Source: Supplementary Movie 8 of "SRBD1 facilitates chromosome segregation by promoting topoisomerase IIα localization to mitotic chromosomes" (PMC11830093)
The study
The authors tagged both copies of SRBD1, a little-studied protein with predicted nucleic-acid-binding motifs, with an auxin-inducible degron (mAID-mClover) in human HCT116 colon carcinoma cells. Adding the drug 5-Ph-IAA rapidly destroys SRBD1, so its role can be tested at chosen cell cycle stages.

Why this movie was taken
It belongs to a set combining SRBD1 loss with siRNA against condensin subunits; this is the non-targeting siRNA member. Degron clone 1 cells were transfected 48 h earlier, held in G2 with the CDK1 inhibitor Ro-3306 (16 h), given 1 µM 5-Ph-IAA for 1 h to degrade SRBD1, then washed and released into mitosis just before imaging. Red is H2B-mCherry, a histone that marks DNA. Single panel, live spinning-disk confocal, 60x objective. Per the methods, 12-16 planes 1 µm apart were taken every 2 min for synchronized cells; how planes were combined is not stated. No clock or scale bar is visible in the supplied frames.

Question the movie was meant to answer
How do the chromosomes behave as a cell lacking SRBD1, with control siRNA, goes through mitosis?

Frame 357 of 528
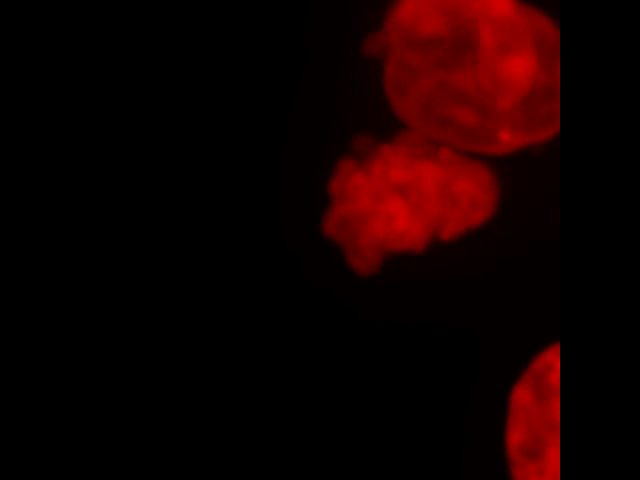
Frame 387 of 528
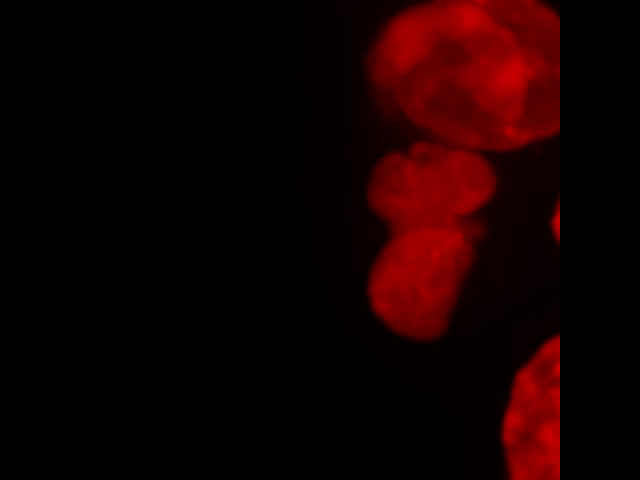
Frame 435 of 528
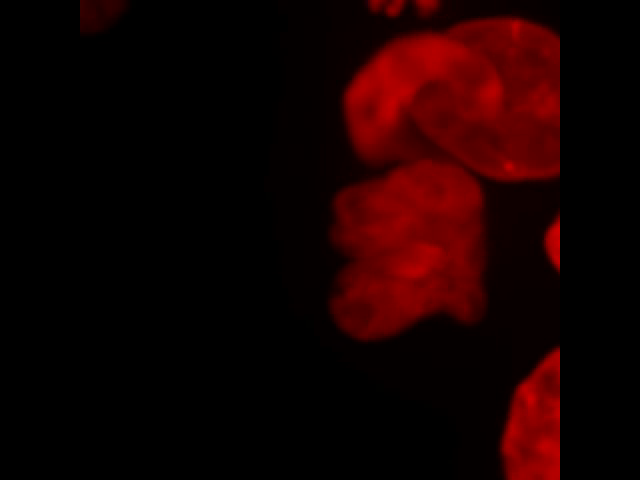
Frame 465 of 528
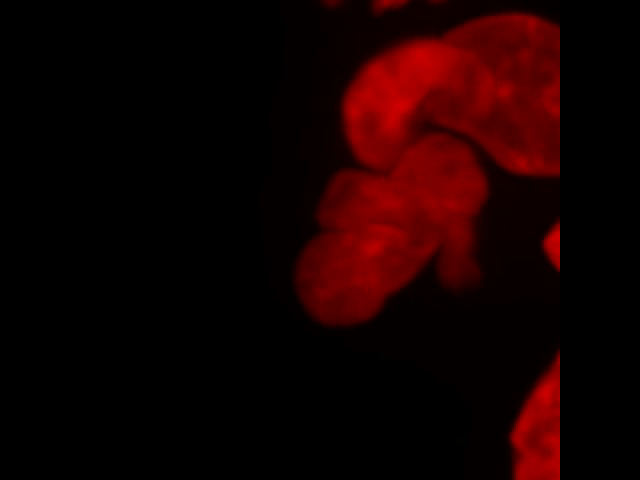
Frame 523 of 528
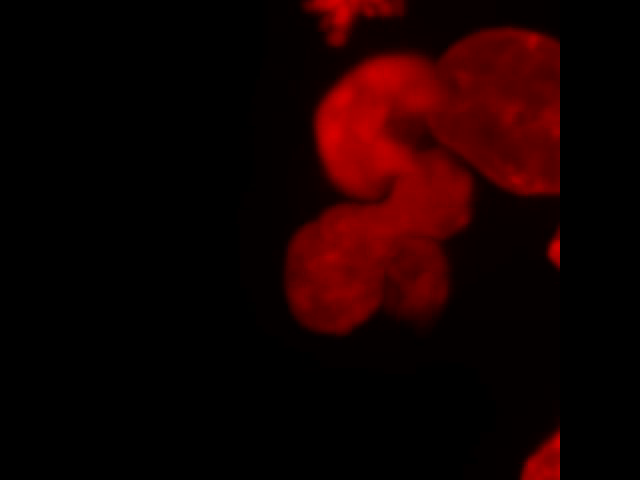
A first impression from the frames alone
A chromatin prong becomes a thread with a teardrop bulb, then the bulb retracts. Frames: a blunt prong at 448-465 thins to a thread ending in a bulb at 478-493, and the bulb shifts back toward the main mass at 508-523. The bulb has no visible DNA connection at its far end. Inference: it may be chromatin caught in a closing furrow or midbody and then released, or a nuclear extension pulled by microtubules or actin. Retraction implies the thread was elastic or actively reeled in, an unusual fate for bridge DNA, which is usually discussed as breaking or being resolved.

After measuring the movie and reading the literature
Stuck DNA forms a stalk that swings back
In one cell whose chromosomes failed to separate, a corner of the tangled DNA was left hanging on a thin stalk and then swung sideways against a neighbouring lobe, with no measured sign of being reeled in along the stalk.

What could not be tested comes first. This movie has one chromatin channel and an unstated combination of planes, so neither the cause of the stalk nor whether the bulb truly rejoins the nucleus can be decided. The event was seen in one cell.

In this cell, lacking SRBD1, the chromosomes align, are briefly pulled and fail to separate. The tangled chromatin decondenses as two joined lumps. The first reader noticed a prong that thins to a thread carrying a teardrop, which then seems to be reeled back.

The shape is real. Each time point fills about six file frames, so the stalk and bulb last six time points (472-502, about 10 min). The stalk is about 60 grey levels bright against a background of 4, and 10-14 px wide. It is printed as the last still of the siNT + 5-Ph-IAA row in Fig. 7a. Nothing is seen attached beyond the bulb.

Two parts of the reading change. First, the prong is not an outgrowth: from about frame 404 it is the right-hand corner of the lower lump, joined to the upper lump; a cleft then opens and leaves it hanging. Second, retraction along the thread is not supported. Against the tracked upper lobe the bulb stays about 45 px from its stalk base from 478 to 502 (derived; base placed by eye, tracking good to several px). It swings sideways while a dim lobe fills the space, and the gap closes from 38 to 5 px. Later shortening, fusion and overlap cannot be told apart.

Other movies give mixed support. Movie 9 (siCAP-H) makes a thread with a bulb, but that bulb never returns. Movie 3 shows a linked lobe coming back, unmeasured, which keeps some shortening possible. Movie 4 has no bulb. Movie 6, with tubulin, shows bundles in clefts between lobes and fragments on a tubulin stalk. The DMSO control, Movie 7, shows none. The full sequence is thus 1 of 5 SRBD1-loss movies. I infer, without a test here, that a furrow or midzone bundle shaped the stalk.

The paper describes collapse and abnormal nuclei, and prints the stalk without comment in the passages read. Bridge chromatin persisting until the furrow regresses is known (PMC3343085; PMC4686863). What remains is one vivid instance; the surprising part, reeling in, is not shown. Three-dimensional imaging with membrane, tubulin and lamin markers would settle it.

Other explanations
1) Active or elastic retraction of the thread, about 10-15%. For: the bulb ends beside the mass; Movie 3 by eye; nothing excludes a late recoil at 506-518. Against: bulb-to-base distance about 45 px from 478 to 502, stalk still visible at 502.
2) Projection or rotation, about 15% as main cause. For: combination of planes is not stated, a dim second lobe appears at the same place, the bulb skirt is blurred. Against: stalk continuous over six time points, upper-lobe match r 0.92-1.0. It may explain part of the disappearance.
3) Extension pulled from an intact nucleus, about 5%. For: rounded, dimmer end. Against: the corner already existed.
4) Bridge to an out-of-view nucleus, under 5%. No link at the far end, but z-range is limited.
5) Repeated-frame, saturation or display artefact: excluded.

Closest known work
Nearest: PMC3343085 (opened in passages): human mammary cells, live H2B-GFP, persistent chromatin bridges cause furrow regression, nuclear strings and binucleate cells. Same: bridge chromatin persists and both masses end in one cell. Differs: separated nuclei, hours-long, telomere dysfunction or bleomycin.
PMC4686863 (opened in passages): PICH loss with topo II inhibition gives non-disjunction, bridges, aborted cytokinesis and binucleation. Same: decatenation failure. Differs: mostly chicken DT40 cells; no stalk tracked in the passages read.
PMC12528419 (opened in passages): nuclei joined by bridges are under tension. Differs: stable bridges between daughters.
PMC1762334 (opened by keyword): PIASγ loss blocks sister separation; no matching shape found.
PMC8774169, PMC11883270 (abstract only): interphase nuclear blebs and tubes.
Left as new: only the particular sequence of a terminal bulb on a stalk swinging back, in one cell.

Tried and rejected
Frame repetition, saturation or display artefact: rejected. Thread shortening: not found from 478 to 502, unmeasurable later. Bulb detaching: stalk continuous while visible. Bulb signal rose from 86k to 136k (478-502) and total signal varied from 2.30 to 2.52 million (478-506); later boxes include overlapping lobe, so neither was used. Neighbour drift replaced by upper-lobe tracking because the neighbour is another cell. Nine literature searches (the earlier draft said ten) showed no report of a bulb returning on a thread in titles and openings of open papers.

